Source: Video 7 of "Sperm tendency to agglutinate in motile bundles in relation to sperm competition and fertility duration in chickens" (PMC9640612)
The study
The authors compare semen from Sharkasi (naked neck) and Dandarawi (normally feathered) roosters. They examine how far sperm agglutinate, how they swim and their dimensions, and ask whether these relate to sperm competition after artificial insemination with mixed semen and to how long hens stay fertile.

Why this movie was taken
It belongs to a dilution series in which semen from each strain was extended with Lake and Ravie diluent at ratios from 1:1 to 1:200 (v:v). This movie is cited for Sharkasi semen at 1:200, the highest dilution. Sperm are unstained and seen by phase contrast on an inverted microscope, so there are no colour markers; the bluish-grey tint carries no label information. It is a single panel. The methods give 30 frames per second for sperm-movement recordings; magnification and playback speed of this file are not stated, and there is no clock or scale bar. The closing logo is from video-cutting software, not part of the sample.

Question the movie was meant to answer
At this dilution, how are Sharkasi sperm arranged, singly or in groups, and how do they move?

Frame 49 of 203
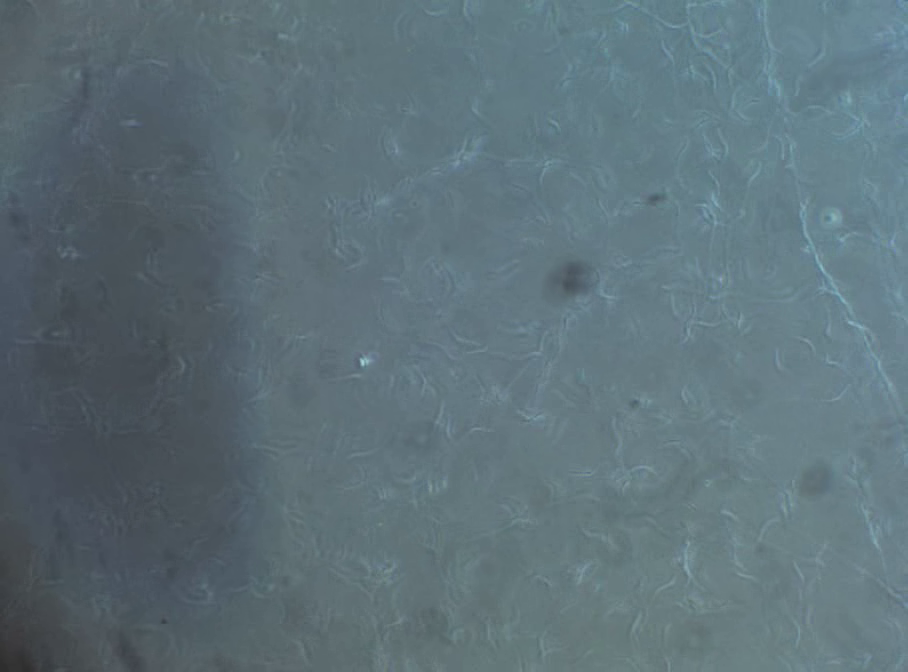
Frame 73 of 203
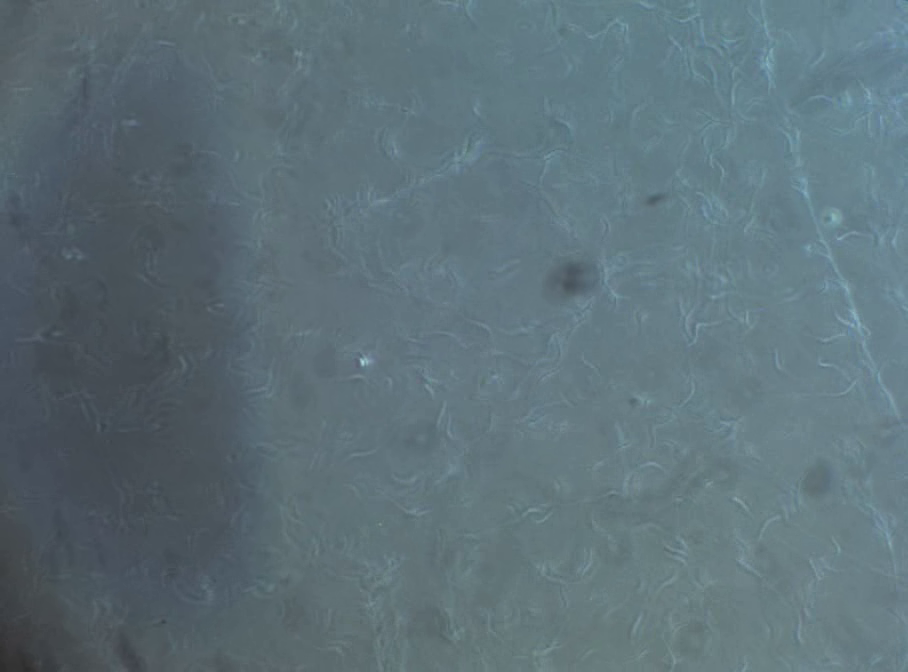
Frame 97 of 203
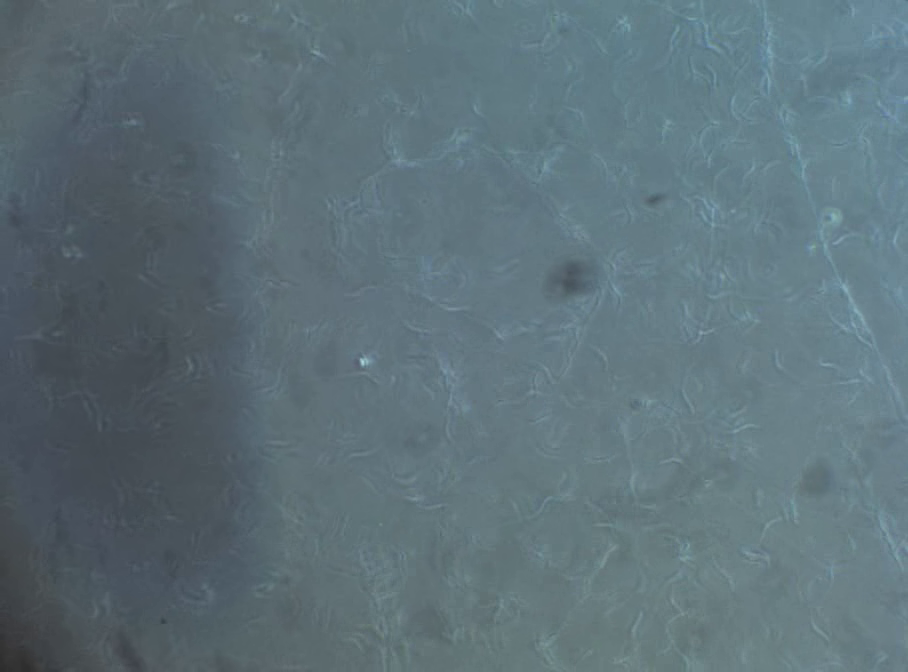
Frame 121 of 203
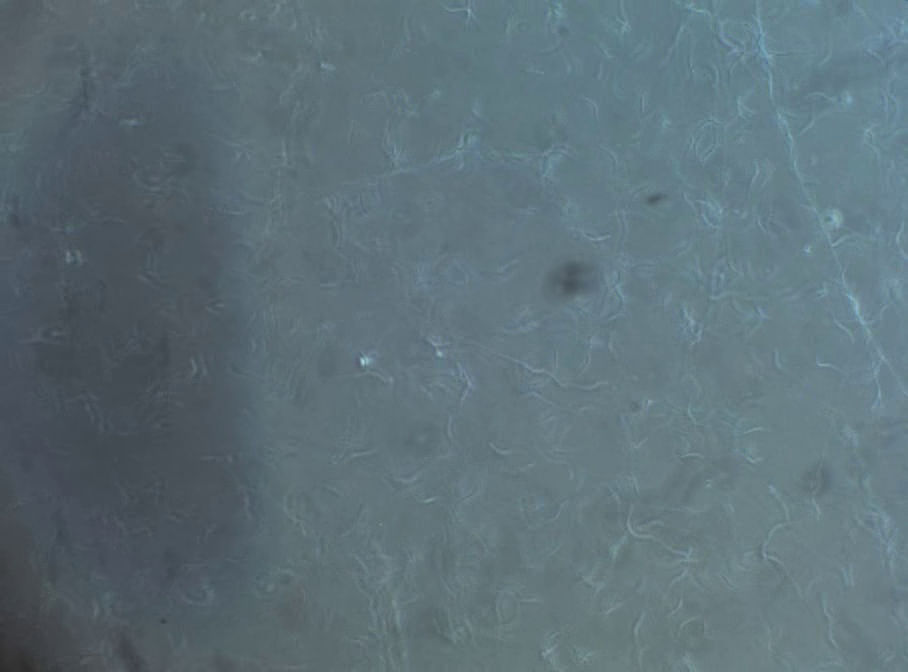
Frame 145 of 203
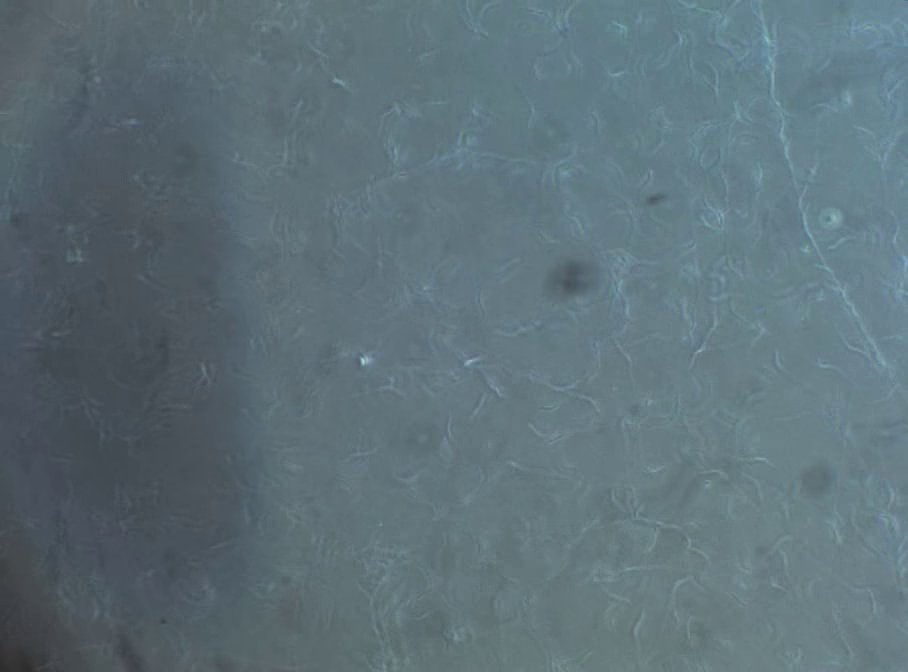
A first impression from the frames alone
The main bundle lengthens at both ends while its middle thins and later bows, like an extensile active filament. The splayed tip advances past the round cell and joins the strand ahead (about frames 53 to 89), while the stretch beside the cell thins. Later the dense part of the far half creeps the opposite way (about frames 121 to 145), and the middle bows sideways after a side branch has come and gone. The notes treat these as separate events. Together they suggest one process: sperm facing in opposite directions within an adhesive bundle push outward, so the bundle extends, buckles and forks without net travel. In other active filament systems, opposed sliding is known to give extension followed by buckling. This would explain why a bundle of motile cells does not swim off. Head direction cannot be resolved here, and the two advances do not overlap in time, so mixed polarity is a guess. Interest lies in polarity, not just adhesion, deciding whether a bundle travels.

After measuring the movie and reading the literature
Stalled chicken sperm bundle briefly spreads both ways
In one heavily diluted rooster semen clip, two parts of a single stuck sperm thread briefly moved apart, in one of six time windows, but whether this is because its sperm face opposite ways could not be tested.

What could not be tested comes first: sperm heads cannot be resolved, so the proposed cause, cells facing both ways, is open. Where the proposed sequence could be tested, it failed. All counts concern one thread in one clip.

The first reader proposed that a Sharkasi sperm thread lengthened at both ends, thinned in the middle and then buckled. The separate movements are largely real. The background did not drift. A splayed tip advanced past the round cell and met the strand ahead. In frames 50-75 the tip block moved 15 px one way and the far end 13 px the other, with 3 px between them at s=295. Random lines elsewhere mostly stayed between -4 and +8 px, although that null covered other time windows and half its blocks failed quality control. The far half later crept 11-16 px at s=385, although one template track and the brightness centroid show less or none.

The spreading is not steady. It is clear in 1 of 6 windows, and within that window the two peaks follow each other. In frames 1-25 the far half moved inward. The middle was bowed by 11-13 px at frames 33-49, straightened as the tip advanced, and bowed again at the end. So bowing does not simply follow extension. The 'thinning' is mainly dimming and starts early; focus may contribute. The tip borders a gap, and the thread continues to the top edge, so its total length is unknown.

Clear two-way spreading appeared in 0 of 4 other movies opened. One movie 6 bundle stretches one way from a held end, along the drift of free particles. Movie 5 has one weak window, movie 8 tracked poorly, and movie 1 was only viewed.

My preferred account, about 60%, is an adherent thread held in its middle, with groups on either side shifting and linking to neighbours. The holding is inferred; static objects near the strand bias the measured stillness. The source says bundles lengthen, attach to each other and move poorly at this dilution. The nearest paper, from the same group, reports sticking and paddle-like free heads along long bundles. Opposed sperm and slow flow each get about 15%, focus 10%.

Sperm opposing one another within a group is known in deer mice, and microtubule work shows that extension alone does not reveal internal sliding. What remains is a brief two-way shift within one thread: a modest lead for head labelling.

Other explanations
1) Extensile bundle of opposed sperm (first reader), about 15%. For: outward motion on both sides in frames 50-75. Against: 1 of 6 windows only; inward motion in frames 1-25; the two peaks are successive; bow precedes the advance; 0 clear repeats in 4 movies. Untested: head direction.
2) Anchored bundle under slow flow, with tip-side sperm going upstream, about 15%. For: a movie 6 bundle stretches one way, the way free particles drift; one bright dot here moves about 1.1 px/frame rightward, frames 123-151; rheotaxis is reported. Against: the dot may be a swimming cell and its part along the bundle is about 0.6 px/frame (my arithmetic); inward motion in frames 1-25 would need the flow to differ.
3) Focus or tilt change bringing stretches into view, about 10%. For: dimming without much narrowing. Against: a recognisable tip and its texture translate with r 0.94. It may explain much of the 'thinning'.
4) Drift or tracking error: background fixed; fixed and ridge-following coordinates agree for frames 49-72. Rejected as the main cause.

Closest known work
Nearest: PMC9338266 (opened; two 12,000-character stretches plus keyword passages). Same strain and threads: leading free heads drag the bundle, free heads along long bundles act like paddles, bundles stick to stationary objects and join into nets. Left as new: only a brief two-way displacement within one stalled thread, which the parts I read do not describe; its videos were not seen.
PMC4123693 (opened by keyword): deer-mouse sperm groups, where cells swim against one another and slow large groups. Differs: head-to-head clusters, no thread or extension.
PMC11268426 (opened by keyword): kinesin-14 microtubule bundles extend with or without two-way sliding, so extension alone does not show the internal motion. Differs: not cells.
PMC9591104 and PMC5466690 (not opened; abstract openings only): bull sperm bundles and clusters.

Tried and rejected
Ridge tracking captured by the round cell; rerun with it masked. Phase correlation around the cell followed the bundle, so not used for drift. Template tracking followed the tip only to s≈182-184 (frames 79-87), then drifted back to 187-188, against the ≈160 seen in strips; the intensity-threshold tip edge failed after frame 69. Template tracking of a second far feature stayed at s=387-391 in frames 101-141 and reached 399 by 149, less creep than block tracking gives; another moved 405 to 426 but with minimum r 0.48. Far-half brightness centroid stayed at 329-344 with no trend. A 12 px bow over about 200 px stores about 2 px of slack (my arithmetic), too little for the tip advance.

